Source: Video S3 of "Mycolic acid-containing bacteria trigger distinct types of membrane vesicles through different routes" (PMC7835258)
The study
The authors examine how Corynebacterium glutamicum, a bacterium with an inner membrane, a cell wall and an outer mycomembrane, releases membrane vesicles. They expose it to different stresses (a DNA-damaging drug, penicillin G, or biotin shortage) and compare live imaging, electron microscopy and vesicle composition.

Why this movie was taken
It is the live-cell film of the biotin-deficient condition; companion movies show the other two stresses. Low biotin (1 µg per litre in the vesicle-release cultures, against 100 µg per litre when sufficient) limits fatty acid synthesis and alters the membrane. Imaging is super-resolution confocal (Airyscan). White is FM4-64, which stains membranes; green is SYTOX green, a dye that cannot cross intact membranes and so reports cells with impaired membranes. Single merged panel, 10 frames. The printed clock runs from 0 to 270 min, so about 30 min per frame if evenly spaced. Scale bar 2 µm. Any yellow arrow is the authors' annotation.

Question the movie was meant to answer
Under biotin shortage, do cells release membrane vesicles, and if so, what is the state and fate of the cells that do?

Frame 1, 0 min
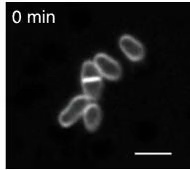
These are *Corynebacterium glutamicum* cells, whose envelope layers an inner membrane, a peptidoglycan-arabinogalactan wall and an outer mycomembrane built on mycolic acids. From other work, the cells elongate by inserting new wall at their poles, then build a septum and separate by a sudden snap that often leaves daughters in a V. The species cannot make its own biotin, the cofactor of the carboxylases that supply both fatty acid and mycolic acid synthesis. Shortage should therefore starve both membranes of lipid, and the film asks whether such cells shed vesicles, and whether they stay intact or die doing so.

At the start the cells look structurally sound. FM4-64 traces a smooth, continuous envelope around each short rod, though the inner membrane and mycomembrane are too close to separate here. One cell has a septum spanning its full width; its strong staining fits two new membranes lying back to back, so the cell had enough lipid to reach late division. The bent rod and small oval below it meet at an angle, probably after an earlier snapping division. No cell shows clear SYTOX green entry, so the membranes still exclude the dye, and no vesicles are resolved outside the cells.

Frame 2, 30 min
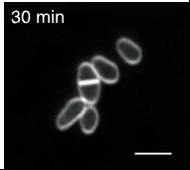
The cells hardly grow over this half hour, while the envelopes stay closed. Well-fed *C. glutamicum* elongates by about 2 µm per hour [PMC3566199], so obvious lengthening would be expected, but the isolated rod stays at about 1.8 µm. Settling on the imaging surface could pause growth as well as lipid shortage, so the pause alone does not show starvation. The septate cell looks slightly fuller and its lower pole is now traced clearly, though sharper focus could account for much of this. The "bent" rod likewise now looks plumper and straighter, so its earlier bend may have been partly a focus effect.

The septum still spans the cell, and its daughters have not snapped apart. Separation needs the peripheral wall to be cut and the outer layer to break, so lipid shortage may be slowing completion of the new poles, but a normal pause before snapping would look the same. Brighter FM4-64 where neighbours touch probably comes from two adjacent envelopes rather than new membrane. The faint SYTOX green haze inside the cells is too weak to indicate permeabilisation, and no vesicles are resolved.

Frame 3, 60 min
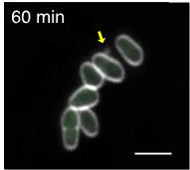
The cells are growing and dividing, and one appears to be shedding membrane while still intact. The authors' arrow marks faint FM4-64-stained material just outside the rod beside the former septate cell, on the flank facing the isolated rod and about a quarter of the way along from its outer pole. Nothing lay there at 30 min. The rod has lengthened, keeps a continuous outline and shows only weak SYTOX green, so this looks like release from a living cell rather than a burst one. Lipid-starved mycomembrane may be budding off, but the two membranes are not resolved, so the source is a guess.

The septate cell has split: its daughters now sit at an angle, with rounded new poles and a narrower contact, as expected after snapping. Its lower daughter has swung round, probably pushing the neighbouring rod upright. That rod has elongated and is starting its own septum, seen as paired FM4-64 spots at the flanks. The isolated rod has gone from about 1.8 to 2.1 µm, so growth is under way; stored biotin or lipid probably still supports it. SYTOX green has risen slightly in all cells, but remains far from clear permeabilisation.

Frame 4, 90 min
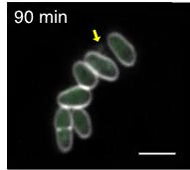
The cells are still building envelope, and the rod at the bottom of the chain is carrying its division forward. At 60 min its FM4-64 signal was two spots at the flanks; now the staining extends inward from both sides, with a fainter stretch at mid-cell. This fits a septum closing from the edge toward the centre, so the cell still has lipid for new membrane, though perhaps not at the normal rate.

The lower daughter of the earlier division has lengthened and swung further across the chain, mostly at its free, tapered end, as expected from polar growth.

The membrane material beside the arrowed rod has become fainter but stays near the same spot. It may be dispersing, leaving focus or bleaching, so one frame cannot show whether it has detached. That rod keeps an unbroken outline. SYTOX green remains weak and diffuse in every cell, slightly up overall, which argues against any single cell having been breached.

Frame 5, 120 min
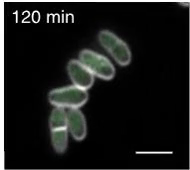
The rod at the bottom of the chain has finished closing its septum: the faint mid-cell stretch is now a continuous, strongly FM4-64-stained bar, so closure took roughly an hour from the first paired spots. Both halves still lie in line, so the outer wall has not yet snapped. The cell above has lengthened again, mainly at its tapered free pole. The isolated rod is slightly longer, about 2.4 µm, at unchanged width, and a faint FM4-64 spot at mid-flank may be its own septum starting. Biotin shortage therefore still leaves these cells enough lipid for growth and division.

The material outside the arrowed rod has lost its compact form, but a weak FM4-64 haze still fills the gap between that rod and the end of the isolated rod. It is about twice as bright as background equally close to other cells, though glow from both rods adds to it. The shed membrane has probably spread between the two cells rather than vanished.

Inside the arrowed rod, FM4-64 looks brighter than in any neighbour, with small patches near mid-cell. Its SYTOX green has risen but only matches the brightest neighbours. A tilted cell or an early septum explains this better than a leak, and the outline stays closed.

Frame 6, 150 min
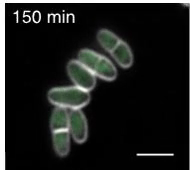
Two more cells are now building septa, including the rod that seemed to shed membrane. The isolated rod had only a faint mid-flank spot at 120 min but now has a thin FM4-64 line across its middle. In the suspected shedding rod, a fainter, slightly bent line extends inward at mid-cell, where the small patches lay, so those patches were probably the start of a septum. It lies about half a micrometre from where the external material appeared, so release was not at the division plane. SYTOX green is slightly higher in most cells and no stronger in this rod than in its brightest neighbours, and its outline remains closed. It appears to have stayed alive and kept dividing after the suspected release.

The bottom rod keeps its complete septum, yet its halves remain in line, so separation lags membrane closure by at least half an hour. Its neighbours have lengthened slightly. Lipid supply therefore still supports growth and new septal membrane. A weak FM4-64 haze remains between the suspected shedding rod and the isolated rod, and no new external vesicles are resolved.

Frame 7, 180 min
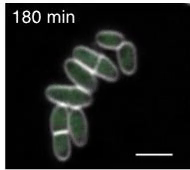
The isolated rod has divided, its two halves now meeting at a wide angle. At 150 min they lay in line across a thin FM4-64 septum. The daughters still touch on the side facing the chain and have opened on the other, as expected if the outer wall broke on one side and held as a hinge on the other; hinged separation of this kind takes about 10 ms in this species [PMC4999543]. Both have closed outlines and weak SYTOX green.

The suspected shedding rod has completed its cross-wall: the partial line now spans the cell. SYTOX green has dipped in most cells, this one included, so no cell is filling with dye. This cell appears viable two hours after the suspected release. A small FM4-64 haze still sits in the notch between it and the free end of the isolated rod's daughter, probably the remains of the external material.

The bottom rod still has not snapped at least an hour after its septum closed, so the delay varies between cells rather than being a uniform effect of biotin shortage. Its neighbours, or a stronger remaining wall, may be holding it. No new vesicles are resolved.

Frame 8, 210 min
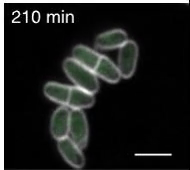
The bottom rod has finally snapped, 60 to 120 minutes after its septum closed. Its lower daughter has swung toward the neighbouring cell and lies along that cell's free end. The flat FM4-64 bar has become a shorter, dimmer contact between rounded poles, as expected once the two new envelopes part and curve under turgor. The outer wall probably broke on the far side and hinged beside the neighbour. The long delay therefore did not mean that biotin shortage had blocked separation.

The rod lying across the chain now has a complete cross-wall where there was at most a faint mid-cell brightening at 180 min. It may have closed faster than the bottom rod's. The isolated pair has lengthened and folded closer together, one daughter now touching the suspected shedding rod. That rod has also lengthened, with its septum intact and not yet snapped. SYTOX green is weak everywhere and still declining, and no new vesicles are resolved.

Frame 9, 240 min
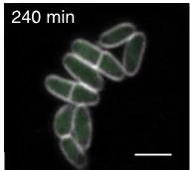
This interval is mainly growth, with no new cross-wall or separation. The two daughters of the isolated rod have each lengthened further, so newly snapped cells keep making envelope with scarce biotin.

The suspected shedding rod keeps its septum at least an hour after closure, much like the bottom rod's delay; the rod lying across the chain is also still joined after closing its septum by 210 min. Both have grown slightly while waiting, so wall cutting at the septum appears to lag behind elongation. The rod between them has no visible cross-wall, showing that divisions are not synchronized.

In the lower group, FM4-64 and SYTOX green both fade at the upper pole of the bottom rod's oval upper daughter and at the free tip of its sister. Crowding has probably tilted these ends out of focus, since a leak should brighten SYTOX green. The dye stays weak, and no new vesicles are resolved.

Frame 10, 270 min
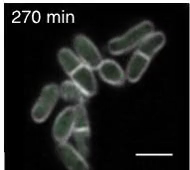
Two delayed separations have now completed, and the cell that seemed to shed membrane has produced two closed daughters. Its halves have parted 60 to 120 minutes after the septum closed, and the lower one is now a rounded oval. A thin FM4-64 link at their junction could be a remaining wall hinge or the sister's pole seen edge-on. The rod lying across the chain has split too: one daughter has swung steeply outward, while the other looks hazy, probably tilted out of focus.

New cross-walls span the rod between them, one daughter of the isolated rod and the upright cell in the lower group, so division continues into another round. None was clear at 240 min, so septa can close within about 30 min here. The upper pole of the bottom rod's oval daughter is sharp again, supporting focus as the cause of its earlier fading.

No cell shows a SYTOX green surge; the dye is less than half its 150 min level. A small, faint FM4-64 spot sits at the free tip of the other daughter of the isolated rod, near where the earlier haze lay, and may be shed membrane stuck there. The suspected release first seen at 60 min is best read as membrane loss from a viable cell whose lineage kept dividing, although its membrane source remains unresolved.

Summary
*C. glutamicum* cannot make biotin, which it needs for fatty acid and mycolic acid synthesis [PMC3398298], so shortage should limit lipid for both its membranes. These cells nevertheless kept growing and dividing after little growth in the first 30 min. Five cell bodies at 0 min, one with a complete septum, became ten by 270 min, three with new cross-walls. That septate cell had split by 60 min, when the authors' arrow marked faint FM4-64-stained material outside an intact neighbouring rod. The material had dimmed at 90 min and from 120 to 180 min remained only as a weak haze between that rod and the isolated rod. The same rod built a septum (partial at 150 min, complete by 180 min) and by 270 min had parted into two closed daughters. The isolated rod divided by 180 min, the bottom rod by 210 min and the rod across the chain by 270 min. The bottom rod's septum closed inward from the flanks, and separated daughters swung to new angles. SYTOX green rose to a weak, diffuse level in all cells until 150 min and then fell to less than half of that by 270 min, without a surge in any. The fall could reflect growth, bleaching, focus or display.

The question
The movie answers partly. Release rests on one event: the arrowed material at 60 and 90 min and its fading haze. It is not resolved as a round vesicle, its detachment was not seen, and it lies between two rods, so even its cell of origin is probable rather than certain. The fate of both candidate cells is clearer. Both kept closed outlines, showed no SYTOX green surge and divided (isolated rod by 180 min, arrowed rod by 270 min). In the companion film with the DNA-damaging drug, some cells do brighten with SYTOX green far above their neighbours, so the dye can report such damage; in the penicillin film several cells carry bright blebs at their poles, unlike the single faint event here. This supports release without lysis, probably by blebbing. The film cannot show which membrane was lost, how often this happens, or, without a biotin-sufficient control, that shortage caused it.

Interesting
1. The shed material appeared about a quarter of the way along the arrowed rod, roughly half a micrometre from its later mid-cell septum, then lingered as haze against the isolated rod; a faint spot sat on that rod's daughter at 270 min. Shed membrane may stick to neighbours; isolated *C. glutamicum* vesicles are known to be received by other cells [PMC10269601]. Confidence is low, with one event and signal near background. Test: label the mycomembrane of donor cells with a fluorescent trehalose probe and mix them with unlabelled cells.

2. Separation lagged septum closure unequally: at most about 60 min in the isolated rod, 30 to 90 min in the rod across the chain, and 60 to 120 min in the bottom and arrowed rods. Neighbours may hold daughters together, or wall cutting may vary. The variation is fairly likely given 30 min sampling; its cause is a guess. Test: faster imaging of isolated and crowded cells at both biotin levels, and of wall-hydrolase mutants.

3. Growth was slow. The isolated rod lengthened by roughly 0.4 µm per hour between 30 and 120 min, against an average of about 2 µm per hour in well-fed cells [PMC3566199], and cell bodies only doubled in 270 min. Yet three septa closed within about 30 min each at the end, so elongation may be limited more than septation. Lipid supply may set this pace, but dyes, light or temperature could too. The slowness is fairly certain, its cause is not. Test: add biotin back during identical imaging.

